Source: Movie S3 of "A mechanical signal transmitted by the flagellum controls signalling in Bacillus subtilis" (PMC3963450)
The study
The authors study the flagellum of the bacterium Bacillus subtilis and the DegS-DegU two-component signalling system, using mutants and an antibody against the flagellar filament protein Hag.

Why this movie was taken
It belongs to a set checking live cells during an antibody time-course. Wild-type cells carrying a PdegU-lacZ reporter (not visible here) were grown in LB to OD600 0.4. Movie S3 is the culture without antibody, 30 min after the start; other movies in the set have anti-Hag antibody or pre-immune serum added. Cells were injected into a thin channel between slide and coverslip and filmed by phase contrast with a 40x objective; there is no fluorescent marker. Single panel. Playback is 5 frames per second; the real frame interval is not stated. The red scale bar is 100 pixels; its length in µm is not given.

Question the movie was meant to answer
Do the cells in this culture move at this time point, and if so, how?

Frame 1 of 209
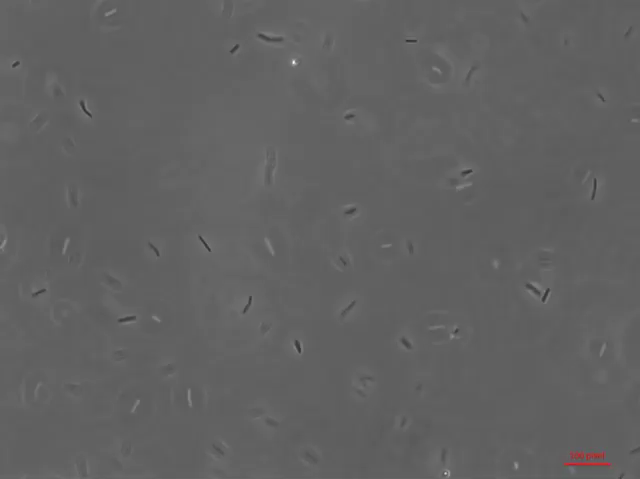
These are wild-type *Bacillus subtilis* cells from a growing culture, rods known to carry many flagella spread over the cell body. Each flagellum is a helical Hag filament joined by a hook to a rotary motor, which MotA-MotB stators drive with proton flow. In a swimming cell the filaments gather into a bundle that pushes the rod roughly along its long axis (a run), and motor reversals loosen the bundle and reorient the cell (a tumble). DegS-DegU, a kinase and its response regulator, adjusts flagellar and other genes. In the wider set, anti-Hag antibody can crosslink filaments and hinder rotation; this untreated culture tests whether cells still swim after 30 min without it.

The cells are now mostly well-separated rods pointing in all directions, with no large clumps. A few longer, bent or kinked ones are probably unseparated daughters; in growing cultures, motile single cells or pairs commonly coexist with non-motile chains. Sharp dark rods lie near focus, while pale or fringed ones lie above or below it, so the cells occupy the depth of the channel rather than a single surface. The filaments are too thin for phase contrast, and a still cannot separate swimming from drift or Brownian motion, so motility remains open.

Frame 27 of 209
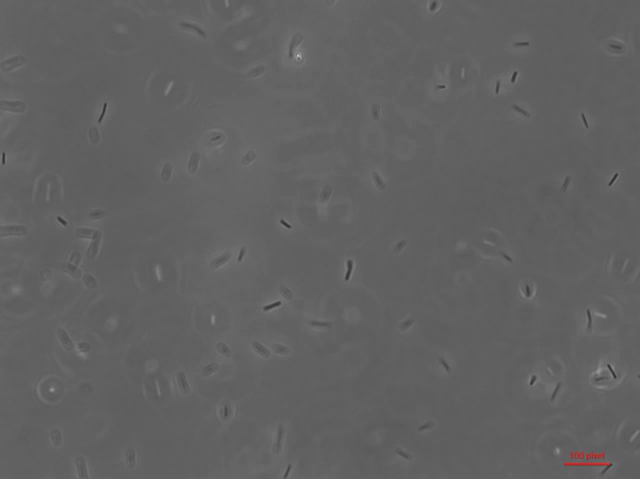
The untreated cells are swimming, which settles the question left open in the first note. A straight rod in the left half travels steadily along its own long axis by roughly seven body lengths, while the longer, slightly bent cell near the top glides lengthwise the opposite way by about three. Two rods that first lay almost touching also part in opposing directions. Bulk flow would carry neighbours together, and Brownian motion would not sustain headings this long, so rotating flagella are the best explanation, probably working as bundles behind each rod.

The long cell's progress shows that greater length does not by itself stop swimming. One slender rod bends its path gradually, without an abrupt tumble. Other cells move little or slowly, so motility is uneven. Several sharpen or fade as they change depth in the channel. Without a frame interval or µm scale, true speed is unknown.

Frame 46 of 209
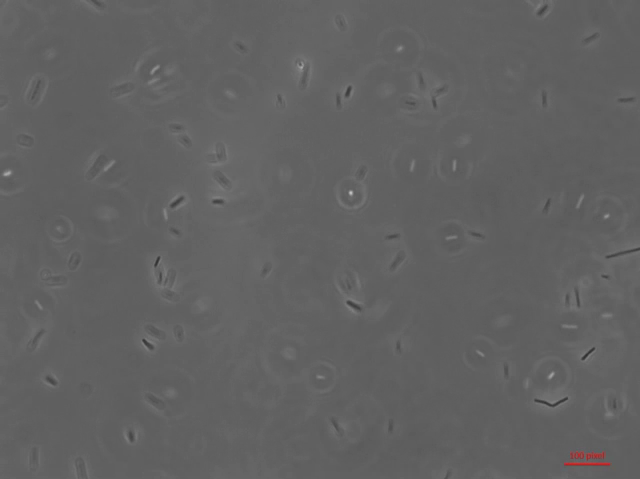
The untreated cells keep swimming, and single runs can now be followed. A rod near the centre advances about four body lengths while its axis turns smoothly through a shallow arc, with no abrupt tumble; its flagella probably stay bundled, and a nearby glass surface may bend the path. In the left half, a pale rod holds its place while neighbours travel lengthwise, which again argues against bulk flow; such still cells may be stuck to the glass or have idle flagella.

Close to the scale bar, a kinked doublet, probably two unseparated daughters, progresses by roughly its own length. Its outline changes from a tight bend to an open V, and the bend points alternately to opposite sides. This suggests that the body rolls in reaction to rotating flagella, although hinge flexing or tilting in depth could contribute. A long, straight cell or chain also slides in lengthwise from the right edge, so elongated forms can move too.

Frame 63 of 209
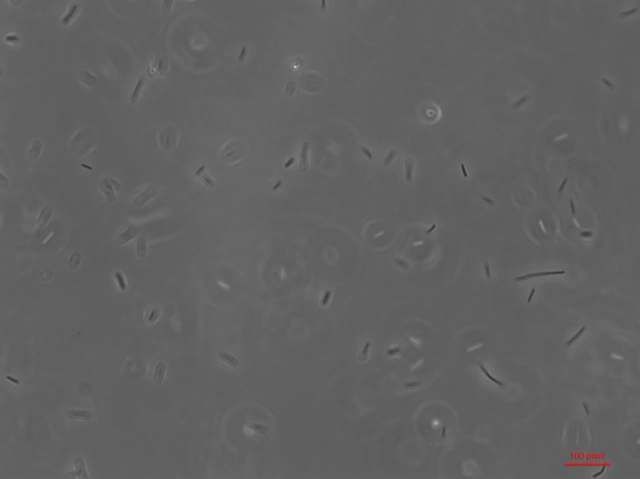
The untreated cells continue in long, smooth runs, and here a large difference in cell length makes little difference to speed. The long, gently curved cell or chain that was entering slides in completely, advancing a little over one and a half of its own lengths at a steady pace. A short rod running nearly at right angles covers about the same distance, some five of its lengths, and passes just ahead of the long cell's leading tip. Neither visibly sticks or turns, so their filaments show no sign of snagging. Their different headings, and a bright particle near the top that stays put while a rod swims away from it, again rule out bulk flow.

Such matching speeds probably arise because a longer body carries more flagella, so thrust rises along with drag. In *E. coli* made to elongate, flagellar number does rise with length, yet very long cells still swim more slowly than normal ones (PMC5435708), so this close match need not hold for every long cell. The kinked doublet progresses more slowly, its bend still switching sides, which strengthens the body-rolling reading. A bent body probably wastes thrust by wobbling.

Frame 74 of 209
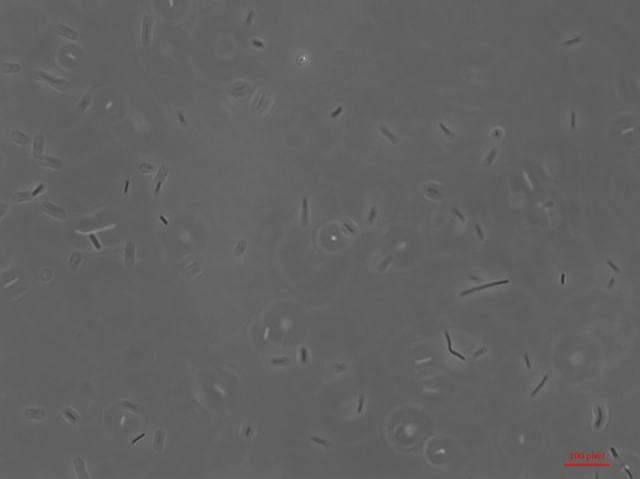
The untreated cells keep swimming, and their bodies now show the counter-rotation that balances the torque of the turning flagella. The kinked doublet goes from nearly straight, to bent one way, to bent the other, then straight again, and repeats this order over roughly six or seven frames while advancing about one body length. A fixed kink seen from the side of a rolling body would do this, whereas random hinge flexing should not repeat so regularly, though a faster roll could be undersampled. A second kinked cell entering near the scale bar also alternates its bend as it swims, and the long cell's faint curve briefly inverts, so it probably rolls too.

The short rod that passed the long cell's tip continues about four lengths on a smooth arc, again without a visible tumble. In the upper right half, a cell first seen end-on as a bright spot lies down into the focal plane and moves off as a rod, so some of what looks idle is swimming in depth.

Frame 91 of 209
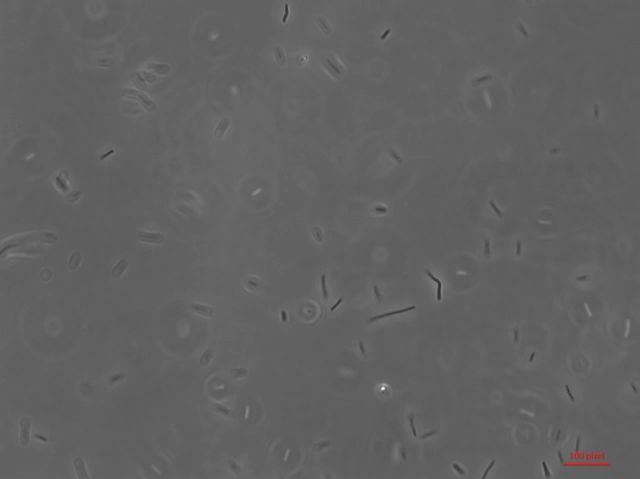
The untreated cells can cross at close range without catching on one another. The kinked doublet swims toward the long cell or chain, passes over or under it, and emerges behind its trailing end. Both are sharp, so they lie at similar depths, yet neither is dragged along or clearly turned. The long cell again covers nearly two of its lengths at an even pace, and the doublet about one and a half. Whether their filaments actually touched cannot be seen, but without crosslinking antibody any contact was too weak to couple them.

The doublet's bend still switches sides about every three frames, before, during and after the crossing. Its flagella therefore probably kept turning throughout, which supports the rolling reading.

Some pale rods toward the left side keep both position and orientation. A free idle rod should at least jiggle and rotate by Brownian motion, so these are probably attached to the glass; their stillness need not mean failed motors.

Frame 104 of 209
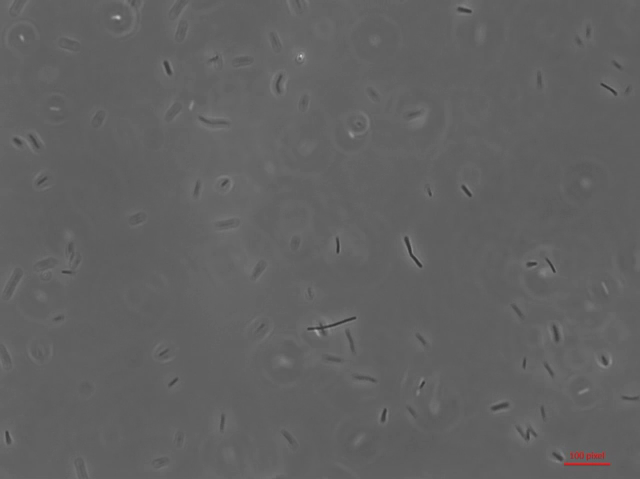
The untreated cells keep swimming, and the kinked doublet now suggests that forward speed and body rolling rise and fall together. It barely advances at first, while its bend opens slowly and flips to the other side; it then picks up speed, gaining about one length overall, and the last flips come about two frames apart. Shared drive from the flagellar motors would explain both, perhaps as a loosened bundle tightens, although motion in depth or sparse sampling could mimic the change.

Two paler rods cross the long cell's path in the opposite direction, and neither party is dragged or stalled. Their different focus suggests they pass at another depth, so this tests filament contact only weakly. A short rod nearby covers about four lengths on a smooth arc without a visible tumble.

Many pale rods at the left also travel, so fewer are attached than my last note implied; one low in the field still keeps its position and orientation.

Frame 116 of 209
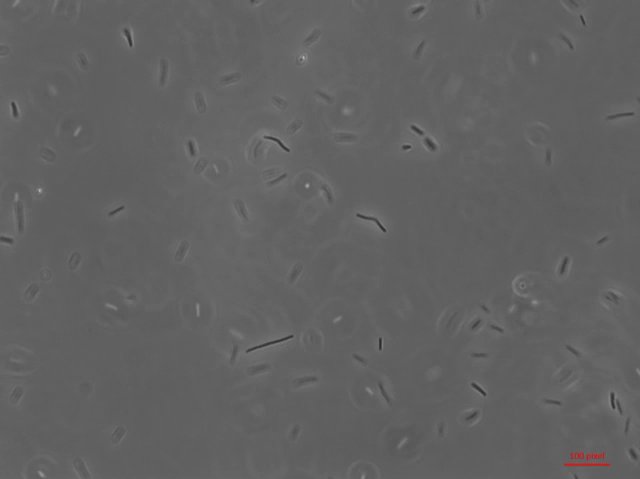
The untreated cells still swim, and comparing two bent cells supports the idea that rolling and forward speed share one drive, the flagellar motors. The kinked cell in the upper left covers about two of its lengths and its bend reverses roughly every two frames; the central doublet reverses more slowly and gains about one and a half lengths, though sparse sampling limits this comparison.

The doublet starts slowly while its leading half fades out of focus, then speeds up on a heading swung by roughly 30 degrees. That end probably tilted in depth, so the slowing is partly apparent, and my last note's bundle-tightening idea is weaker. The gradual turn does not look like a tumble.

The faster kinked cell passes a pale rod without being held. Right of centre, a short rod curves into line behind another and they travel together; hydrodynamic interaction or chance could explain this without linked filaments. The long cell keeps its earlier pace.

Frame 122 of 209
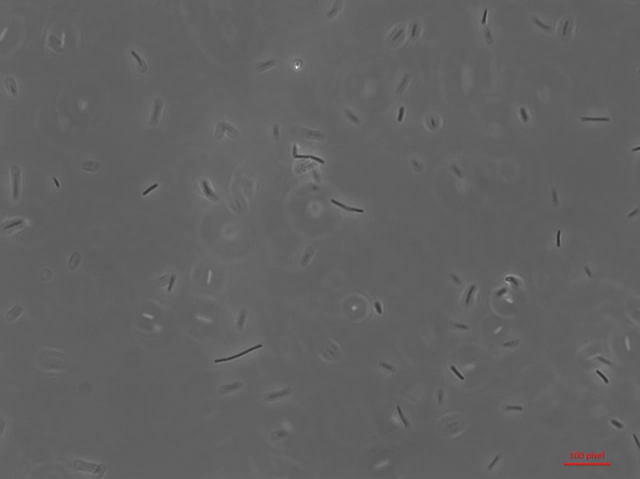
The untreated cells probably do tumble: right of centre, the leading rod of the close pair swims steadily along its axis, then nearly halts for about three frames while its body swings from its line of travel to roughly upright. A run-like stretch, a pause and a swing of the body on the spot fit motor reversal that loosens the bundle, although a wobble or tilt in depth is possible. Its companion keeps going and separates from it while losing focus, which argues against linked filaments.

The upper-left kinked cell meets a rod swimming nearly at right angles, which comes into sharp focus as it touches the kinked cell's outline. The kinked cell still advances about one length, so the contact point slides from its middle to its trailing end and the rod is not towed; any filament contact was too weak to couple them. Its bend keeps reversing throughout.

The central doublet gains about two thirds of a length, its bend reversing every two or three frames. Low at the left, the pale rod that had kept its position and orientation now pivots by about 50 degrees around one pole, so it is probably held to the glass at that pole only. The long cell swims on steadily.

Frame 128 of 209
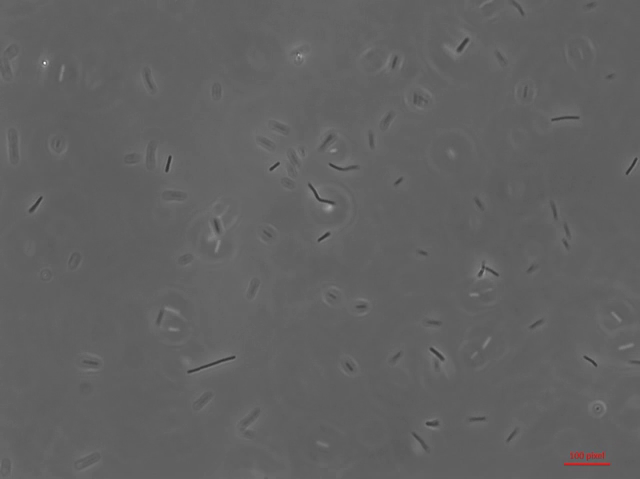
The untreated cells show a second half to the probable tumble: the rod that had halted right of centre keeps swinging, from upright to horizontal, while it hardly moves, then sets off again along a path turned by roughly 100 degrees from its earlier run. A pause followed by a new run fits bundles reforming after motor reversal, although tilting in depth could exaggerate it. It travels about one length and ends overlapping a pale neighbour, both out of focus.

Close encounters still give no sign of filament coupling. The rod at the trailing end of the upper-left kinked cell draws apart from it, opening a clear gap, so their contact was brief. The kinked cell gains about one length and passes the central doublet, swimming the opposite way, side by side at about one body length. Neither is deflected much, and both bends keep reversing every two or three frames, so their motors probably turned throughout. Two rods further right now cross outlines; whether they separate will test for coupling.

The pole-held rod low at the left pivots a further 40 degrees or so the same way. A tethered flagellum's motor could turn it, but Brownian motion or passing swimmers could too.

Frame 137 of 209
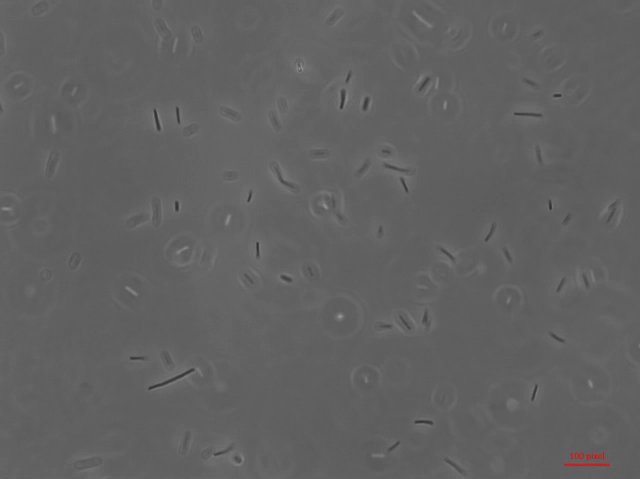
The untreated cells pass the test left open in the last note: the two rods that crossed outlines come apart and swim off on different headings, leaving a gap of about two body lengths. Neither drags the other, so any filament contact was brief or weak.

A second encounter says the same. A short rod cuts across the leading tip of the kinked cell and for a few frames looks joined to it end to end, then moves clear. The kinked cell still advances about one and a half lengths on nearly the same heading, and its bend keeps reversing during the overlap, so its motors probably never stalled. They may have passed at slightly different depths.

The central doublet gains about one length with its bend still switching, then blurs as it leaves focus. Above it, two rods that nearly overlapped swim off the same way as a gap opens; the trailing one wobbles about its path, as an off-axis flagellar bundle might cause. The long cell advances about three quarters of a length. The pole-held rod low at the left stops its swing and starts to turn back, so whatever drives it can act in both directions.

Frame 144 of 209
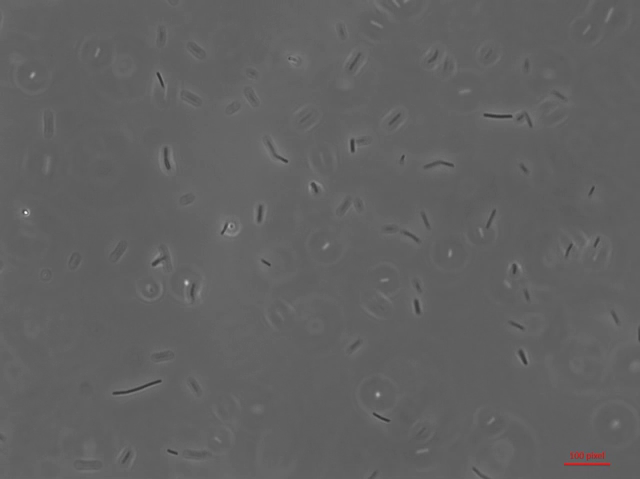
The untreated cells keep swimming, and the two bent cells again roll and advance at different rates, supporting the idea that the flagellar motors drive both. The faster kinked cell gains about one and a quarter lengths, its bend flipping nearly every frame toward the end. The central doublet gains about two thirds of a length while its bend reverses and returns only once over the interval. Its leading half is pale, so it is probably pitched in depth and part of its progress may be hidden. The long cell swims on, its slight curve inverting and then returning, as a rolling body would show.

Left of the doublet, an end-on cell barely shifts sideways while its defocused spot sharpens to a small ring, so it changes depth, probably by swimming along the viewing axis. A short rod passes across it with a wobble.

In the upper left, a sharp rod and a strongly defocused one meet head-on and now overlap. Their focus differs so much that they probably pass at different depths, so whether they separate will say little about filament coupling.

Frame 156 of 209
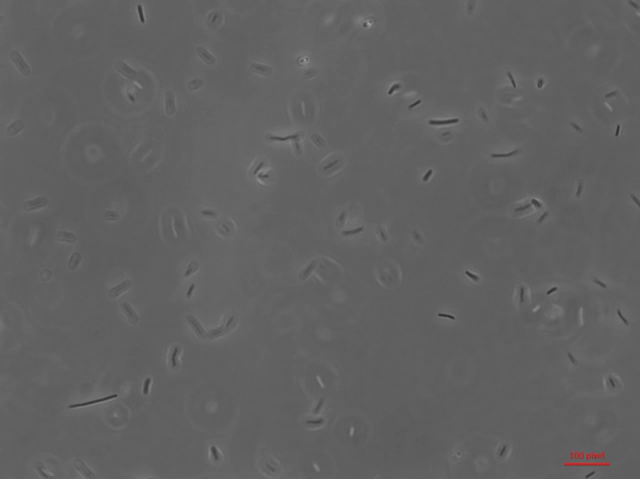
The central kinked doublet gives the clearest stop-and-turn so far: it almost stops for about eight frames, pale and folded in a V, then swings its axis to nearly horizontal and begins to move again as it returns to focus. It can be followed through the crossing with a pale rod, so it is very probably the same cell throughout. Motor reversal that loosened its bundle would explain a stall followed by a swing of the body, but it was out of focus, so pitching in depth could account for part of it. Its bend stopped flipping during most of the stall, as expected if the motors drive both rolling and progress.

The two rods that met head-on in the upper left come apart within about four frames, opening a gap of about two body lengths, but they were probably at different depths.

The faster kinked cell, now right of centre, gains nearly two lengths at its earlier pace, its bend still switching sides. It outpaces a straight cell of similar length above it, swimming steadily the opposite way. That weakens my earlier suggestion that a bend costs much speed; flagellar number or motor drive probably matters more. The long cell advances about four fifths of a length, roughly a quarter slower than just before.

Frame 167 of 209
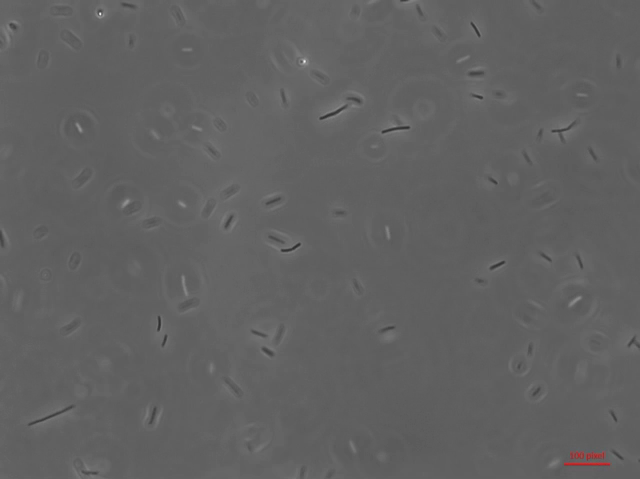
The central doublet has recovered from its stall: it now swims at its earlier pace, about one and a third lengths in this interval, and its bend again flips every two or three frames. Its new heading lies roughly 80 degrees from the one on which it slowed, so the pause ended in a real change of direction, as a tumble would give. At first a pale rod lies across its leading half; within about five frames the rod slips back past its trailing end and a clear gap opens, so no lasting link forms. A short bent cell swimming the opposite way now overlaps its leading tip, which sets up a new coupling test.

Near the centre, a smaller bent cell advances nearly three lengths with its curve inverting, and comes alongside a pale rod travelling the same way. It covers roughly one and a half times the distance of the long cell, which gains about four fifths of a length and is still slower than before. This qualifies my earlier note that length hardly affects speed: cells clearly differ, probably through flagellar number, bundle geometry or motor drive, although motion in depth hides some of their travel.

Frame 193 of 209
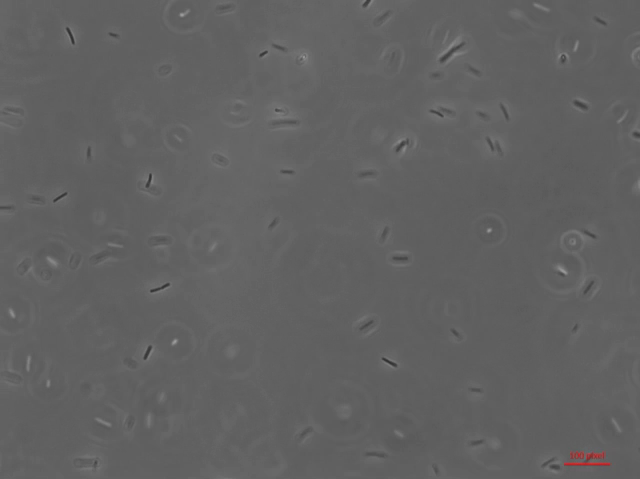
The untreated cells pass the coupling test left open in the last note: the short bent cell slides back along the kinked doublet and is clear of it within about nine frames. The doublet keeps its pace through the overlap, advancing a little over three lengths in all while its bend keeps switching sides, so any filament contact did not hold or brake it. It holds the heading it took after its stall, as a new run would.

Runs here persist without a visible tumble. The straight cell covers a little over three lengths at a nearly constant pace, even as it blurs and leaves focus, and the smaller bent cell covers about six, its curve still inverting. In *B. subtilis*, runs are driven by counterclockwise motor rotation, so these motors probably stayed in that state, with bundles intact. The smaller cell's pale companion travels the same way at first, but the gap between them widens, which argues against a link. The long cell or chain swims out past the left edge, still moving lengthwise.

Low at the left, the pole-held rod pivots one way by about 130 degrees, then back by about 70. Motor switching in a tethered flagellum could do this; passive pushing by neighbours cannot be excluded.

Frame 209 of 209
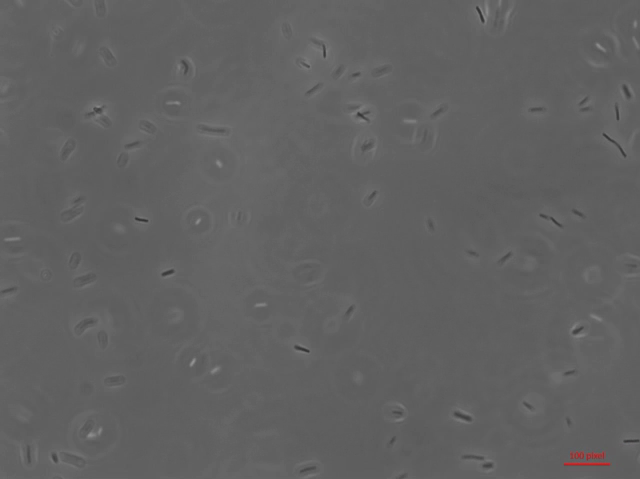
The untreated cells are still swimming at the end of the movie, and several runs bend smoothly rather than breaking into tumbles. Right of centre, two nearly touching rods each cover about six lengths along similar arcs while the space between them widens, so they match speed without being linked. A rod below them and a pair of pale rods above also turn gradually toward their own left, whereas fewer cells curve to their right. Near a solid wall, counter-rotation of body and bundle makes flagellated bacteria swim in arcs (PMC4438609); opposite turns here could reflect the two channel walls, though this is a guess.

Near the two rods, an end-on cell tips into the focal plane and swims away as a rod, again showing that some apparently slow cells are moving in depth. A long, kinked cell or chain also enters lengthwise from the right. The pole-held rod low at the left pivots through more than 100 degrees about its fixed pole, so even this attached cell is not rigidly stuck.

A few last overlaps stay unresolved, but the movie shows sustained, uneven swimming without visible lasting coupling; it does not report DegS-DegU activity.

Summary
*B. subtilis* swims by turning helical Hag filaments with proton-driven motors; the filaments bundle and push the rod, while the body counter-rotates. Frames 1–209 span about 42 s of playback; real time is unknown. By frame 27, separate rods were travelling along their own axes in opposing directions, and swimming continued to the end. In-focus rods that could be followed typically advanced about two fifths of a short rod's length per frame. A long cell or chain swam from its entry around frames 46–63 until it left before frame 193, slowing by about a quarter around frames 144–156. Kinked cells alternated their bend while advancing (clearest at frames 63–135), probably because the body rolled against its flagella. Most followed runs were straight or smoothly curved. Two stop-and-turn events are the best tumble candidates: a short rod around frames 119–128, turned by about 100 degrees, and the central kinked doublet, which stalled around frames 144–152 and left roughly 80 degrees off its approach. Close encounters around frames 91, 122–128, 137, 156–161 and 167–193 ended in separation without towing. Two pale rods at the left stayed attached: one kept position and orientation throughout, the other lay still until about frame 114, then pivoted back and forth about one pole. Some apparently slow cells moved in depth.

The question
Yes: nearly all the in-focus cells in this culture that could be followed move, by active swimming. The movie answers this clearly. Rods travel several body lengths along their own axes in different directions (frames 1–27, 46–74 and 167–209), while two attached rods stay in place, so neither bulk flow nor Brownian motion suffices. They swim mainly in smooth runs, with body rolling and occasional possible tumbles. How they swim is therefore answered only partly: filaments are invisible, true speed is uncalibrated, and cells deep out of focus escape counting. In the anti-Hag movie of the same set most cells lie in small clumps or alone and hardly shift, whereas the early untreated and pre-immune movies show swimming like this one. This culture therefore behaves like the controls, but its appearance alone cannot tell it from them, so its identification as the 30-min untreated sample rests on file order. The movie does not report DegS-DegU activity.

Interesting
1. Kinked cells alternate their bend as they advance. They probably roll in reaction to flagellar torque (fairly sure). In the central doublet the flips rose from two to five per twelve frames as its speed roughly doubled (frames 87–123), which supports a shared motor drive, though its tilt in depth also changed. High-speed filming with labelled filaments could test this, and lowering motor drive should slow both.

2. A long cell or chain swims only a little slower than short rods. Flagellar number may rise with length, offsetting much of the extra drag, or unseparated daughters may share the motile state even though chains are commonly non-motile. I am sure of the movement, unsure of the cause. A membrane dye, labelled Hag and a *hag* promoter reporter would show septa, flagella and expression.

3. Curved runs bend both ways, with left turns about twice as common as right among sharply focused cells. The early untreated movie shows mostly right turns and the pre-immune one mostly left. Focus near one or the other glass wall could explain this, since counter-rotating cells circle near solid walls (PMC4438609); this is a guess, and off-axis bundles would also bend paths. Three-dimensional tracking at different depths would test it.

4. One attached rod pivots in both directions about one pole (frames 114–209). A tethered flagellum whose motor switches direction is possible, but passing swimmers or Brownian motion could also turn it. Filming it with the motors de-energised would tell these apart.

